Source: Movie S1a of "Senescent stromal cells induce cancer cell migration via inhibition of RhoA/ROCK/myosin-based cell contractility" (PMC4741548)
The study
The authors make human fibroblasts senescent with bleomycin, collect the medium they condition (Sen CM), and test what the secreted factors do to the shape, cytoskeleton and movement of T47D human breast cancer epithelial cells in culture.

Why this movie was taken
It is probably the control for the companion Sen CM movie, with T47D cells in fresh serum-free EMEM-based medium (FM). Single panel, grey-scale transmitted light (the methods describe phase contrast, 10x objective), no fluorescent marker. The methods give one image every 15 min for 36 h, starting after 24 h in the medium, but the 191 frames here do not match that, so the timing of this file is uncertain. No clock is printed. The white bar at lower left is unlabelled; phase-contrast panels in the paper use 20 µm bars, but this is not confirmed here.

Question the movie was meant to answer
How do the shape and position of individual T47D cells behave over time in fresh medium without senescent-cell factors?

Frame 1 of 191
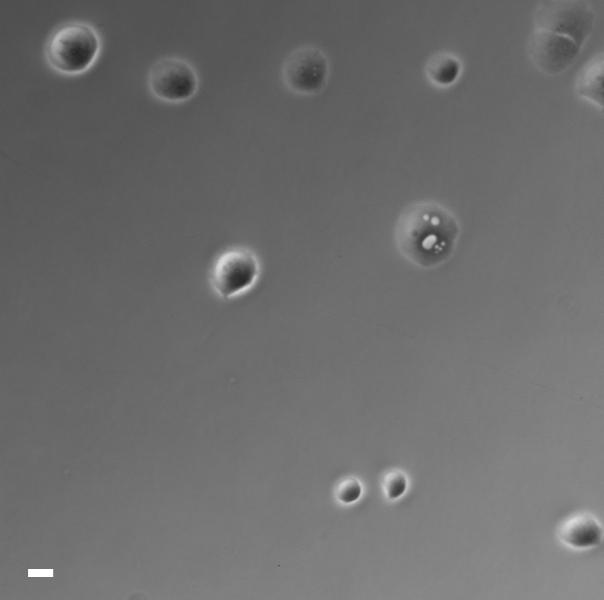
T47D cells are luminal breast cancer epithelial cells that normally hold together in islands through E-cadherin junctions tied to cortical actin. A single cell's shape reflects a balance: actin polymerising at the edge and integrin adhesions spread it, while actomyosin tension in the cortex rounds it up. To migrate, it must break that symmetry, with a protrusive front and a contractile rear. The movie probably follows this balance in fresh serum-free medium, as the baseline against which factors from senescent fibroblasts can be judged.

At the start most cells are isolated, compact and unpolarised: nearly circular outlines, with no broad lamellipodium or long process. Differences in phase halo suggest different degrees of spreading. The small, bright-rimmed cells, including two close neighbours that may be sisters, are thick and probably weakly spread, whereas paler cells lie flatter. The broadest flat cell has a thin skirt around a centre holding several bright, vacuole-like inclusions, whose identity phase contrast cannot settle. One cell tapers to a point, perhaps a local adhesion or retracting edge, though one frame cannot show direction. Near the upper right corner two flattened cells share a bright boundary, consistent with retained epithelial cell-cell contact.

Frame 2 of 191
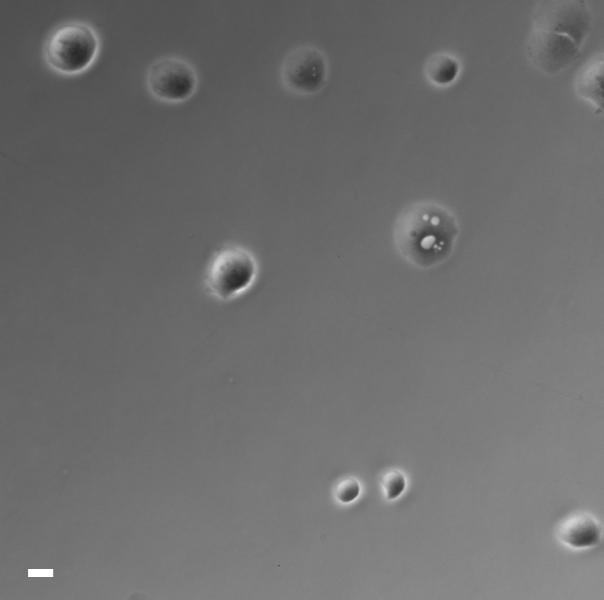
The tapered cell is remodelling its edge without clearly going anywhere. In one frame interval, its sharp point gives way to a blunter, uneven fringe along the same side, while the opposite margin keeps its smooth, bright rim. Local actin polymerisation, probably Arp2/3-driven ruffling or small protrusions, would produce this if it briefly outpaced cortical tension there. Blebbing or partial release of an adhesion could also do it, and phase contrast cannot separate these. The change weakens the idea that the point was simply a retracting tail, but a single step is too short to call this a leading edge.

The partly visible cell at the right border also has a rougher lower margin, and the flattened pair beside it keeps its shared boundary, although that line looks more jagged. The other cells hold their outlines and spacing; their slight common shift is stage drift, not migration. Edge activity is therefore local to a few cells, and most remain unpolarised.

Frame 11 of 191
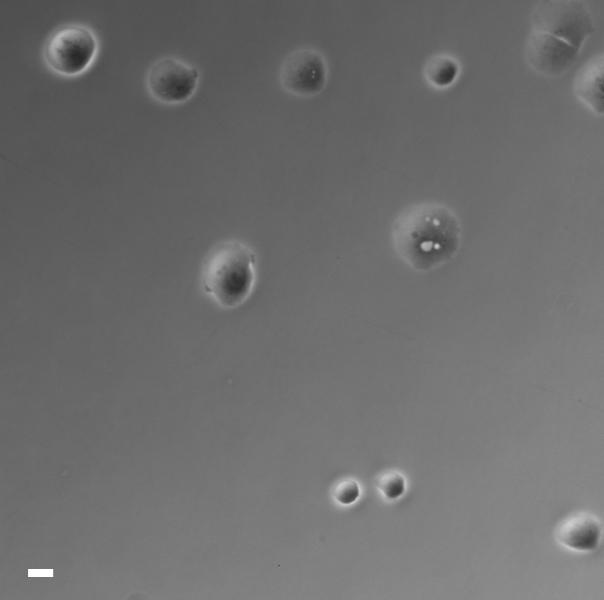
The central, formerly tapered cell is spreading rather than migrating. It puts out a short pointed protrusion on the side opposite its earlier fringe, pulls it back within a few frames, then forms small projections at other points on its rim. Meanwhile it becomes longer and broader, its halo softens as it flattens, and its centre barely moves. Actin-driven protrusion and new adhesions are probably gaining on cortical tension at several sites in turn, without one site suppressing the rest to set up a stable front. This weakens the idea that the first fringe was a leading edge.

Similar local activity appears elsewhere: an upper-left cell grows a small knob late in the interval, and one of the small neighbours changes from pointed to angular. The vacuolated cell fills a notch in its margin while its inclusions rearrange, the smallest perhaps fusing. The flattened pair keeps its shared boundary, and no cell clearly leaves its place.

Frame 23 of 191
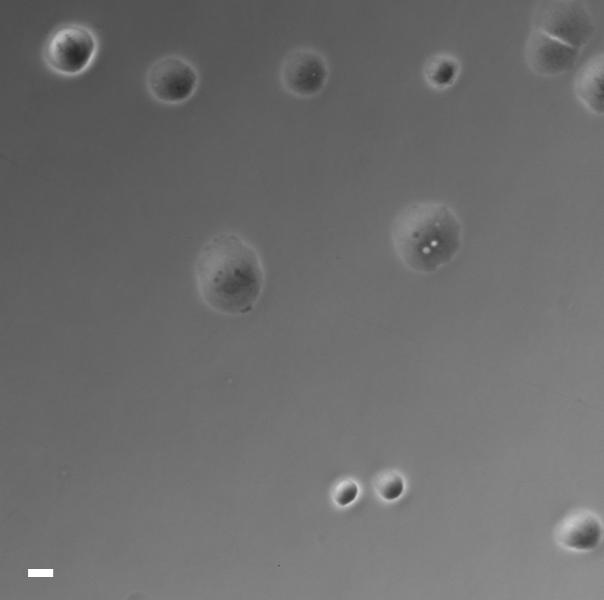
The central cell carries its spreading much further, flattening into a broad, thin oval while its centre stays almost in place. It widens on nearly all sides, its bright rim fades, and dark structures around its centre become visible as it thins. Small points and dark folds appear at successive places on its margin and do not last, so actin-driven protrusion and new adhesions are probably still gaining ground all round, with no lasting front. This is isotropic spreading, not migration.

Elsewhere cortical tension seems to win: the upper-left cell withdraws its knob and the angular small neighbour becomes rounder. The vacuolated cell's largest inclusion shrinks and the upper ones fade, leaving two small spots. Fluid loss, vesicle turnover or movement out of focus could explain this, and fusion alone does not. The flattened pair's shared boundary becomes straighter and more continuous, consistent with a contact under tension, though phase contrast cannot show E-cadherin.

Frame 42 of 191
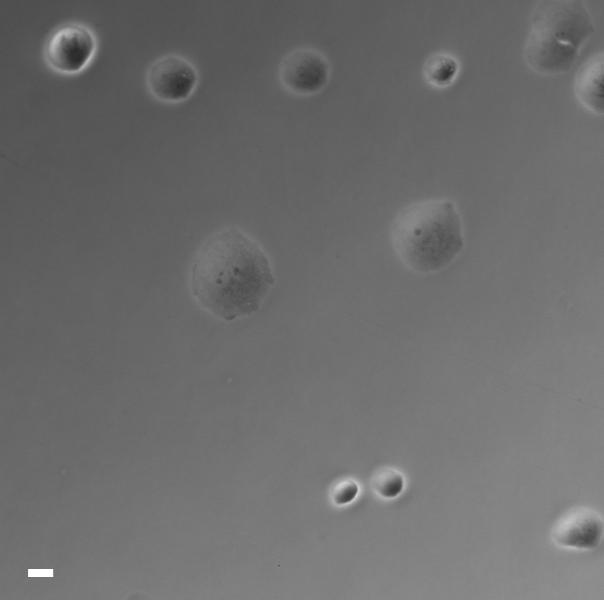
The central cell keeps spreading in place, but its gain is slower and its edge busier. It broadens from an oval towards a disc, its halo nearly gone, while small scallops and dark folds come and go around the rim, most often on the lower and right sides. Lamellipodial actin is probably being built, ruffled and pulled back in short cycles, with adhesions securing only part of each advance. Its centre hardly moves, so there is still no front-rear polarity.

The vacuolated cell loses its last two bright inclusions around mid-interval, and one dark spot remains. Emptying, shrinkage or a change of focus are all possible. Its right margin becomes angular, with two corners joined by a straighter edge, as expected if adhesions anchor the corners and cortical tension pulls between them.

In the flattened pair, the bright boundary shrinks to a short central bar. The contact is probably flattening or overlapping as the cells spread, which weakens my tension reading; they have not separated. Most compact cells hold their shape and place.

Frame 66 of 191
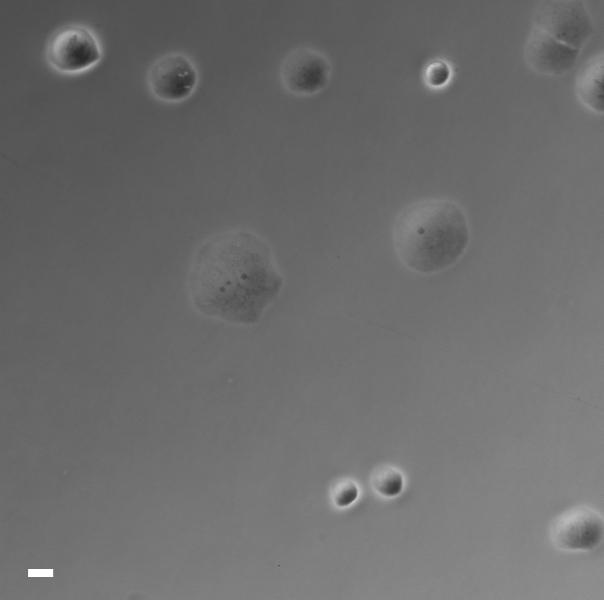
The small compact cell near the flattened pair tries several protrusions, then loses them all at once. It turns angular, its interior fills with bright and dark granules, and it puts out short projections, the largest a dark knob toward its lower left. Then, within a single frame interval near the end, it becomes a small, smooth, bright-rimmed sphere, leaving a dark speck where its margin had been. Weak adhesions probably failed together under cortical tension, and the speck may be membrane or matrix torn off with them. The granules and knob also fit early death with blebbing; mitotic rounding is a third possibility. A later division, respreading or fragmentation would separate them.

The central cell now reaches mainly to one side. Its right margin forms two blunt corners with a concave edge between, as if adhesions hold the corners while tension draws in the span. Its dark spots, possibly nucleoli, shift a little the same way, but the opposite margin has not followed, so this is asymmetry without migration.

The vacuolated cell instead fills out its straight edge into a smooth curve and keeps spreading slowly. The thick, bright-rimmed cell in the upper left corner gains a corner that persists to the end of the interval. The pair's boundary again spans the contact, so the shortened bar was probably a temporary change in contact height or overlap.

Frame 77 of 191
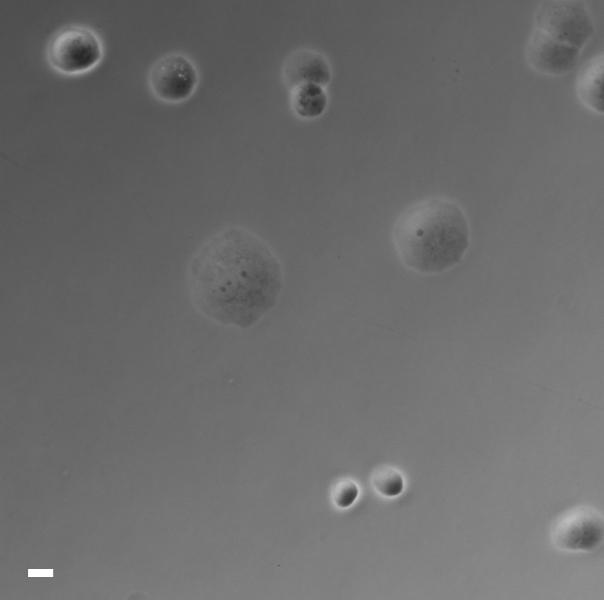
The small cell that rounded up has now let go of the substrate and lodged against a neighbour. It travels about five of its own diameters in five frames, staying spherical with no front or tail, while all other cells hold their places, so stage drift is excluded. Passive rolling or drift in the medium is more likely than crawling, which supports adhesion failure as the cause of rounding. A few small specks stay on the dish where it had been, probably pieces of membrane or matrix left at old adhesion sites. It stops abruptly against the compact, flatter cell, partly overlapping it, and remains there to the end of the interval; the frames cannot show whether any adhesion molecule holds it.

The cell enlarges and its halo weakens from the moment it rounds, before it touches anything: its rim widens about one and a half times in diameter by the frame before contact. After contact coarse dark granules appear. Because the enlargement starts while the cell is free, swelling in an injured or degenerating cell is more likely than spreading onto a new support. It has not divided.

The central cell fills the concave span between its two corners and becomes nearly round, so its rightward asymmetry was temporary. The thick upper-left cell's corner has also largely rounded off.

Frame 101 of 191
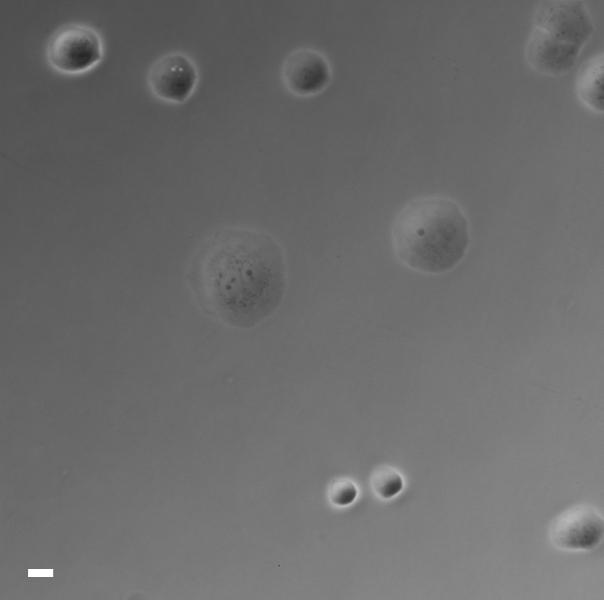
The small rounded cell breaks away from its neighbour and is carried off intact. It first shifts to the neighbour's edge, then separates, and in one frame interval crosses about six of its own diameters to lie just below the thick cell in the upper left corner; one frame later it has left the view. It stays round, swollen and coarsely granular throughout. So long a jump without any front or tail is passive transport in the medium, and the contact with its neighbour was too weak or short-lived to hold it. The swelling and clumped interior suggest a dying cell, but without a death marker that stays a guess. Only the small specks at its original site remain. The neighbour stays round and in place.

The central cell reorganises inside a nearly constant outline. Late in the interval, over two or three frames, its granular cytoplasm draws into a compact inner disc, leaving a clear, thin skirt that is widest on the left, while its dark spots move slightly right. Peripheral adhesions probably hold the margin while actomyosin tension or microtubule motors gather organelles inward. The persisting spots, if nucleoli, argue against mitotic entry. This could be a first step toward polarity or retraction, but the cell has not migrated.

Near the upper left, the cell with bright inclusions grows a small point on its lower edge, and the thick corner cell regains a corner on its right side.

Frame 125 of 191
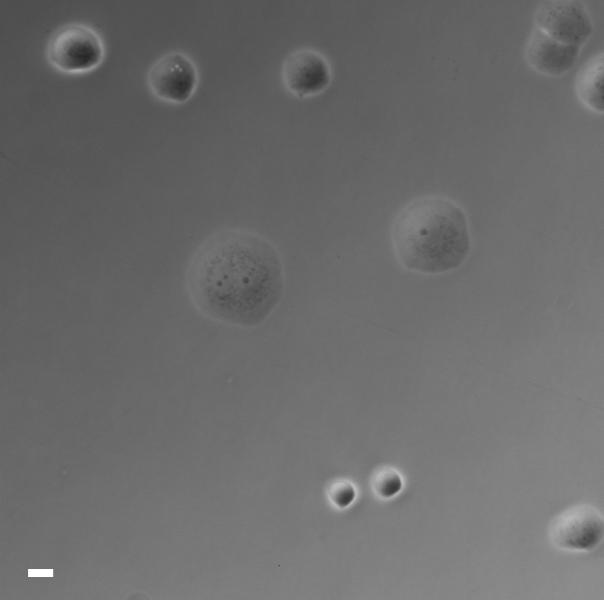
The central cell reverses part of its earlier reorganisation while staying in place. Its compact granular disc keeps a sharp lower border through mid-interval, then loosens and spreads outward, while the ragged left skirt becomes a smoother, more even rim. My suggestion that gathering might begin polarity or retraction now looks unlikely.

While the granules are crowded inward, two granule-poor lobes show side by side, one around the pair of left spots and one around the single larger right spot, with a cleft of granules between them. The cell may therefore have two nuclei, or one bilobed nucleus, with the dark spots as nucleoli; phase contrast does not show the envelope. The right spot sinks relative to the left pair, turning the line between the lobes clockwise by about 28 degrees, while the two left spots keep their spacing and turn less than half as much. The lobes are probably shifting past one another rather than spinning as one rigid body, perhaps moved by microtubule motors or actin flow. A blunt corner persists at the lower right, but the spots move away from it, so it is not acting as a front.

Elsewhere, protrusions remain small and local: the round upper-middle cell forms a tiny point late on its lower edge, and the left small neighbour becomes more pointed. The vacuolated cell turns squarer, perhaps because tension draws its edge straight between adhesions. No cell migrates.

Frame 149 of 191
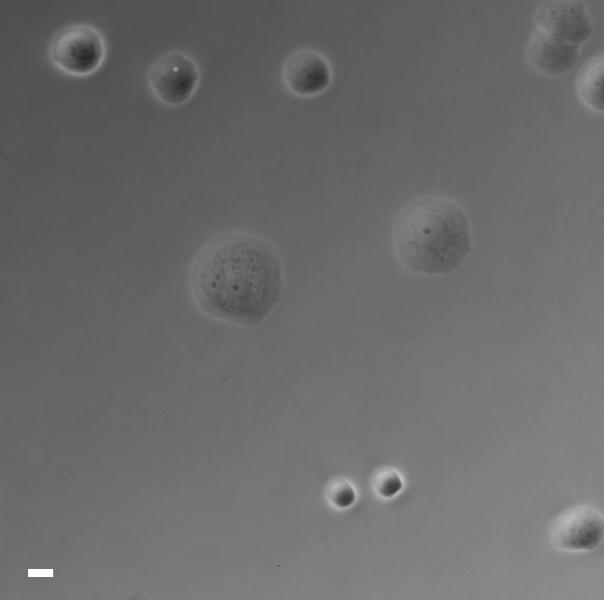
The central cell stays put while its two granule-poor lobes keep shifting past each other. The right spot moves left and drops below the level of the left pair, turning the line between them clockwise by a further 14 degrees or so; it first draws away slightly, then ends about a fifth closer. The two left spots keep the same spacing throughout and tilt, if anything, the opposite way. One rigid nucleus turning in the plane would carry all three spots together, so two nuclei, or two lobes joined flexibly, fit better. A nucleolus moving within a single nucleus, or rolling out of plane, remains possible. The granular cytoplasm is again set off by a clearer skirt above and to the left, where the margin draws in slightly. Inward gathering thus seems to fluctuate rather than prepare for migration.

In the upper-left cell with bright inclusions, three spots become one by mid-interval, by fusion, loss or focus change, and its pointed lower edge rounds. The upper-middle cell quickly loses its tiny point. No cell migrates.

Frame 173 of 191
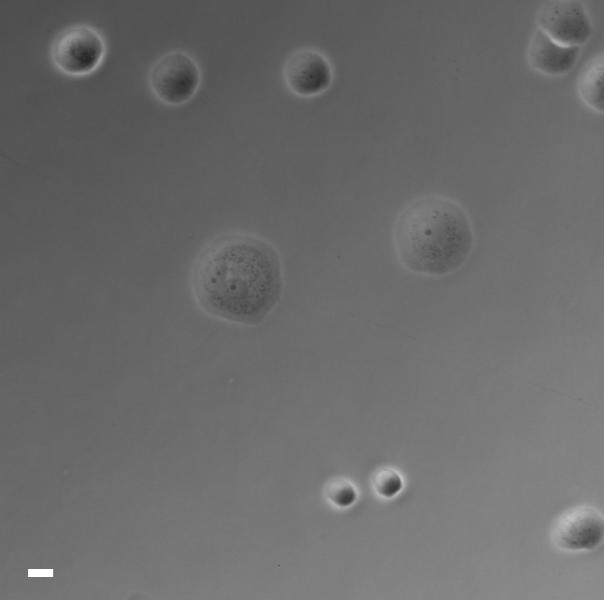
The flattened pair remodels its contact while both cells stay in place. From mid-interval their faint boundary brightens into a continuous arc, with the upper cell bulging into the lower, whose free sides straighten. The contact has probably become steeper or thicker as cortical tension drew the cells in, with the tenser or more pressurised upper cell indenting its partner. One margin riding over the other would look similar, and phase contrast cannot separate these. The contact's repeated fading and return suggest a stable pair with a changing interface.

In the central cell all three dark spots now turn clockwise together by about 12 degrees, with little change in spacing. A smooth, rounded, granule-poor area becomes distinct around the right spot, apart from the left pair, which supports a separate nucleus or lobe there. The shared turn means the two lobes can also move as a unit, probably because the same cytoskeleton surrounds both. The granules stay gathered within a clear skirt.

The vacuolated cell loses its right-hand corner and becomes nearly circular, so that anchorage was temporary. The last bright inclusion of the inclusion-bearing upper-left cell fades, by loss, shrinkage or focus change, and its outline rounds. No cell polarises or migrates.

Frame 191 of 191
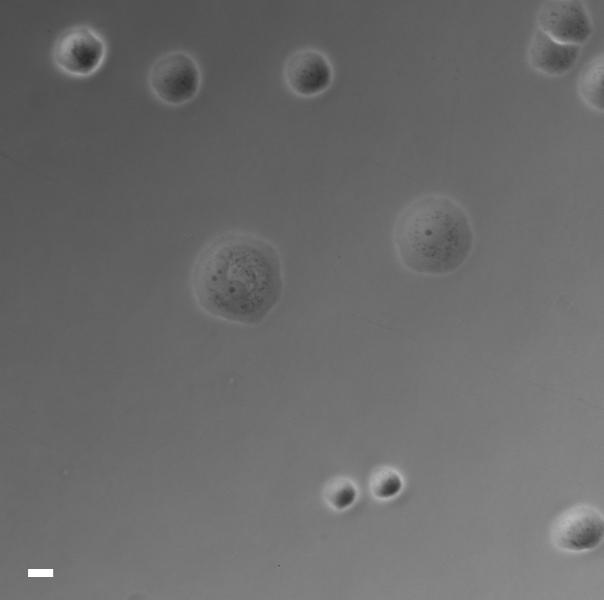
The cells end the movie as they spent it, adjusting shape in place without setting up a front and rear. In the central cell, the right dark spot drops a little more and the left pair rises slightly, turning the line between them clockwise by about 13 degrees with little change in separation. The left pair itself keeps its own tilt, so the right lobe is again swinging around the left one rather than one nucleus spinning. The granule-poor patch above the right spot becomes a clearer crescent, with granules crowded along its outer side, as if organelles were packed around the two lobes.

The two small neighbours soften slightly: late in the interval the right one loses its angular edge and broadens a little toward its partner, but they do not touch. The thick cell in the upper left corner forms a small irregularity on its upper right margin. The pair keeps its bright contact arc.

Across the movie, probably in fresh medium, protrusions start but are not stabilised into directed movement. Spreading, detachment and contact remodelling occur, yet no cell visibly crawls away or divides.

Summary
T47D cell shape reflects a contest between actin-driven protrusion with adhesion, which spreads a cell, and cortical tension, which rounds it. Migration needs one side to win persistently. Here, most isolated cells stayed compact and made only brief points, knobs or corners. The central cell was the exception: its tapered edge softened by frames 2–11, it spread on nearly all sides through frames 23–42, and by frame 77 it covered roughly four times its starting area (three to five, depending on where in the halo its edge is placed). Its outline then changed little while its granules gathered, loosened and gathered again (frames 96–191). The vacuolated cell lost its bright inclusions by frame 38 and spread slowly to about 1.6 times its starting area. A small cell tried several protrusions, rounded in one step at frame 65, swelled as it drifted onto a neighbour by frame 71, broke away after frame 77, was carried across the field and was gone at frame 81, leaving specks at its old site. The flattened pair stayed together while its contact faded and returned. Real times are uncertain, so I give frame numbers; the molecular explanations are inferred.

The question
In what is probably fresh medium, individual T47D cells keep rounded outlines and stay in place; their protrusions do not last and no stable front and rear form. The attached cells shift by less than half a cell diameter, and the only long displacements (frames 66–71 and 78–80) belong to one detached, round cell and look passive. Frames 1, 77, 125 and 191 show this best, and frames 1–42 show that spreading is not migration. The movie answers the question clearly for these few cells in this field, but only partly for the population: the condition and timing are uncertain. The companion low-magnification movie, probably Sen CM, looks very different: many cells there grow long, curved or branched processes, which supports reading this one as the control.

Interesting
1. The central cell may have two nuclei or a bilobed nucleus. Granule-poor lobes surround two spots on one side and one on the other (clearest in frames 104–116). The line between the lobes turns clockwise by about 70 degrees between frames 77 and 191, while the two left spots keep their spacing and show almost no net turn. One nucleus spinning rigidly in the plane does not fit this. Moderate confidence. Test with a DNA dye, lamin and nucleolar markers in three dimensions, with dynein or actomyosin inhibition.

2. Cells sharing one medium spread very differently: one enlarges about fourfold, one about 1.6-fold, others barely change, and one lets go and swells. Differences in adhesion, cell cycle or health could explain this. The variation is clear; its cause is not. Test by tracking many cells with paxillin, cell-cycle and death reporters, and by varying matrix coating.

3. Bright inclusions come and go. The vacuolated cell loses them by frame 38, while an upper-left cell shows them from about frame 42 to 153 and not at the end. They might be macropinosomes, other vacuoles or lipid droplets. Low confidence, as focus may contribute. Test with fluorescent dextran, lysosomal and lipid dyes, and focus stacks.

